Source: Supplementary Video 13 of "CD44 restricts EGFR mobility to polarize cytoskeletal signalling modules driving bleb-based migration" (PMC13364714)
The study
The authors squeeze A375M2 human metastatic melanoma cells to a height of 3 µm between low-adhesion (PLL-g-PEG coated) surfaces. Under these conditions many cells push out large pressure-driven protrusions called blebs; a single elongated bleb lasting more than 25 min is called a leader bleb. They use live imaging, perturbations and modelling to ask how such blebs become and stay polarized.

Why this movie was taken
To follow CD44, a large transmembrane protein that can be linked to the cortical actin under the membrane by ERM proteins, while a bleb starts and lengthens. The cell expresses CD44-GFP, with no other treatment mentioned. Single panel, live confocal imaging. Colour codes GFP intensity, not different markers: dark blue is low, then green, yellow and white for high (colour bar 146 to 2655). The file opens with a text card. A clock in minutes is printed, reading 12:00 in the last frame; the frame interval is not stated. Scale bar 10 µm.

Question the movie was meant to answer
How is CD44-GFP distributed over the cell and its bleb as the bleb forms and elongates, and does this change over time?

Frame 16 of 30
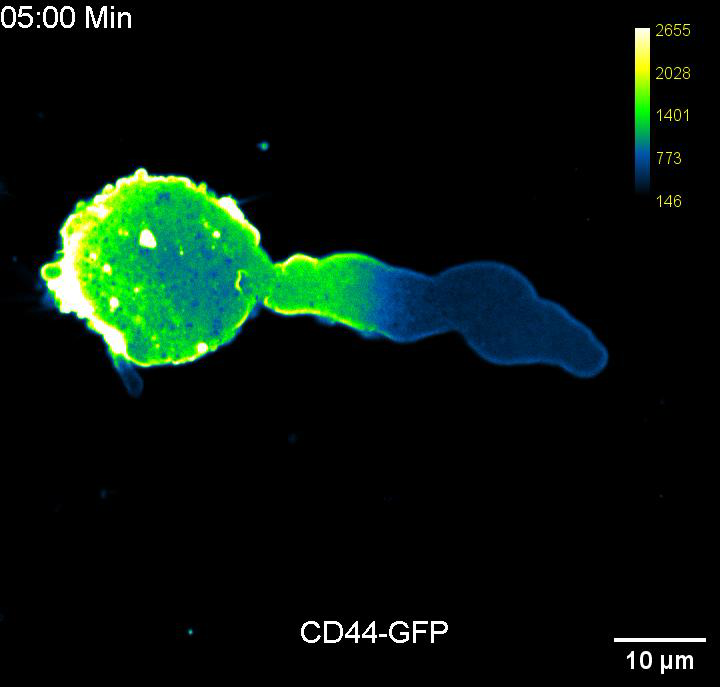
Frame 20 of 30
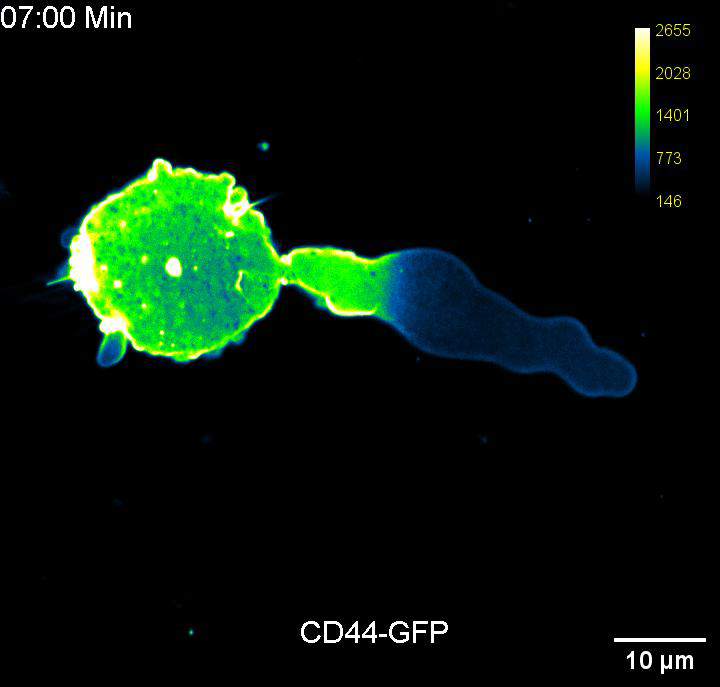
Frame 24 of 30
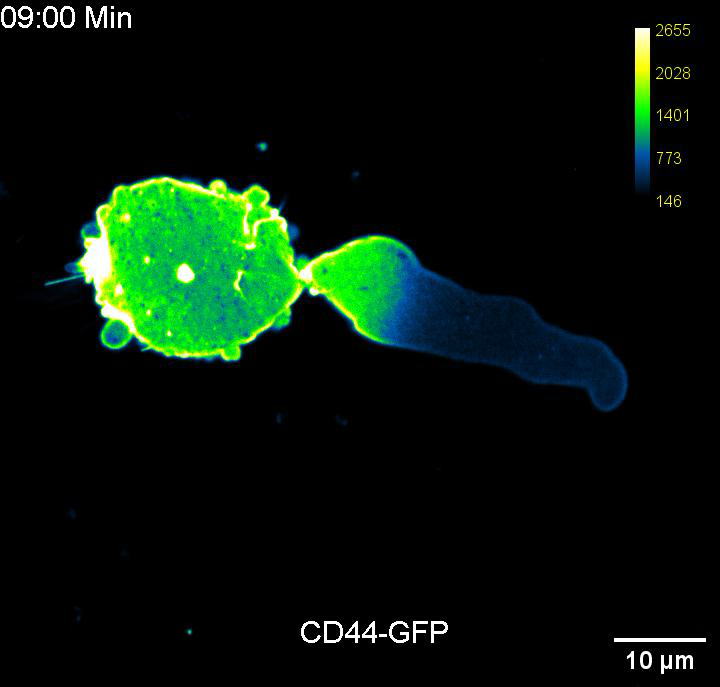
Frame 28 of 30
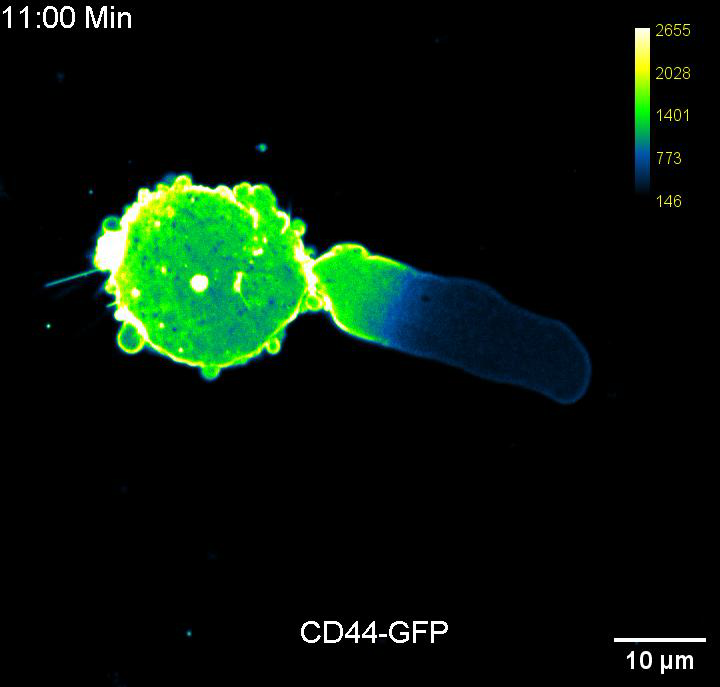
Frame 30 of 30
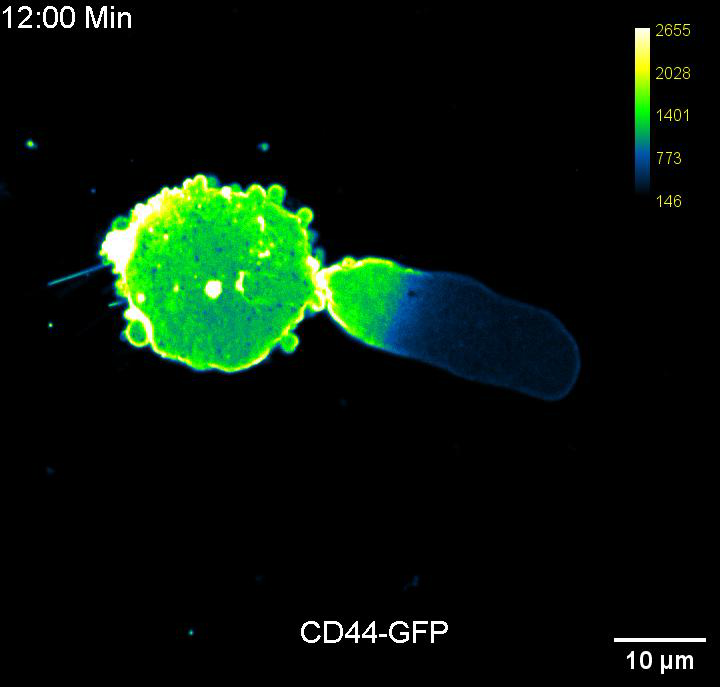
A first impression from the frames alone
A deep CD44-rich infold forms at the collapsed bleb and then breaks into internal puncta. Seen: from about 7:00 the crumpled margin folds inward, and by 8:30-9:00 a continuous bright line runs several micrometres into the body, ending near puncta already visible there. From about 10:00 the line becomes interrupted, and by 12:00 mainly separate bright puncta remain while the outer edge is scalloped by small blebs. Inference: this could be removal of surplus membrane by infolding and scission, similar to macropinocytosis, and would take CD44 off the surface. It could also be a cleft between blebs or a flap over the body that flattens or leaves focus.

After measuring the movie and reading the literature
Crumpled old bleb edge becomes enclosed, then fragments
In one squeezed melanoma cell, the crumpled edge of a withdrawn bulge, rich in the surface protein CD44, came to lie inside the cell outline as new small bulges grew beside it, then broke into a few dots and mostly faded; the movie cannot show whether any of it was swallowed.

This rests on one event in one cell, and the tests that would decide its cause (z-stack, outside dye, endocytic marker) cannot be run on the movie. What follows is what was seen, then what is inferred.

As this confined melanoma cell launches its leader bleb, the previous broad bleb collapses. Its edge crumples into a CD44-bright rim by 4 min and a saturated clump by about 5-6 min. The first reader saw it fold deep into the body and break into puncta. The line and its break-up are real; the geometry differs.

It is not one line. A small bleb grows on the clump at 7-8 min, and the clump opens into a V, then a U with limbs about 1 um apart. The bright bar beneath it derives from a spot traced back to the first cell frame, though it changes shape. With that spot as landmark, the inner tip sinks about 1.5-2 um while the nearby cell edge moves outward 1.1-1.3 um. So much of the apparent depth, 2.4 um at 6 min and 4.5 um at 8.5 min, may be new margin growing past a remnant, but a real inward part remains. The split is soft: another body landmark drifts by about 1.6 um against the first, and total body area does not grow. Signal between the limbs is cell-like, so no open gap is seen. A neighbouring hook is fixed to the substrate and unrelated.

The line then beads in place and leaves the edge by about 11-11.5 min. Bright deep area falls from 5.7 to 1.6 um2 and about two thirds of the excess signal is lost, while body brightness is stable. That argues against most of it being kept in focused vesicles; flattening, loss of focus or degradation remain open.

I favour enclosure of a crumpled remnant by new blebs and partial dispersal (about 55%, inferred). Infolding with scission (about 22%) and a fold against a plate (about 20%) are not excluded. Of five other movies, one EGFR movie shows a bright border with puncta as a bleb is resorbed, but it ends there, and none shows the full sequence.

I found no report of it in the passages and figures opened; Fig. 6f,g uses this cell for the bleb gradient. The peer-review file was unreadable. The nearest paper is the 2026 report of sub-bleb invaginations that sometimes fragment (PMC13213987). What is left is one CD44 instance from a retracted bleb: a new case of a known kind.

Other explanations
A. Infolding then scission into sealed vesicles (macropinocytosis-like or a fragmenting invagination): about 22%. For: inward component of 1.5-2 um; beads appear in place, then detach; fragmentation is noted for sub-bleb invaginations (PMC13213987). Against: no lumen resolved; the most prominent internal spot is older; signal is not conserved in the dots (early values are lower limits because of saturation). Sealing untested.
B. Fold or flap on the top or bottom surface against a plate, later flattened or out of focus: about 20%. For: dots fixed in the body frame fit surface folds as well as vesicles; cell-like signal between the limbs. Against: the limbs join the free edge at frames 23-25. Cannot be separated from the leading account in one plane.
C. Artefact (saturation, compression, drift, spliced frames): about 3%. Against: the structure spans about 10 frames and reaches 4-5 um; no duplicate frames.

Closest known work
PMC13213987 (opened in part: keyword passages and discussion): sub-bleb invaginations, inward plasma-membrane folds at the bleb base near residual cortex, form on bleb expansion, vanish on retraction, and 'in some cases ... appeared to fragment and become internalized as vesicular structures'; seen in several lines, with protein localisation shown in M2 melanoma. Same: inward membrane line at a bleb/body border, break-up into dots. Differs: Cav1, Piezo1 and FBP17 rather than CD44; folds arise de novo at a growing bleb, here from the crumpled remnant of a retracted bleb, over minutes, under 3 um confinement. Left as new: only this CD44-marked, retracted-bleb instance, in one cell.
Not opened, abstracts only: PMC4632591 (bleb retraction by membrane shrinkage and cortex remodelling; model); PMC3009604 (bleb-associated macropinocytosis in viral entry); PMC8371123 (dynamin-shut membrane reservoirs).

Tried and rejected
Tracking the hook with a drifting window jumped to the clump; a fixed box was used. Straight-up edge distance failed in 6 of 19 frames; 30 and 60 degree rays filled the gap. A component-based inner-tip measure was confounded by other margin pieces, so the inner-tip figure is a kymograph reading. Conservation of CD44 could only be tested as a lower limit; the local background also shifted (1367 to 1852), but it fell over frames 20-30, which would raise, not lower, the excess. 'The body spreads over the remnant' was dropped: body area does not rise. The hook as part of the fold was rejected. Searches on retraction, macropinocytosis, folds, clefts and CD44 uptake found nothing closer than PMC13213987.

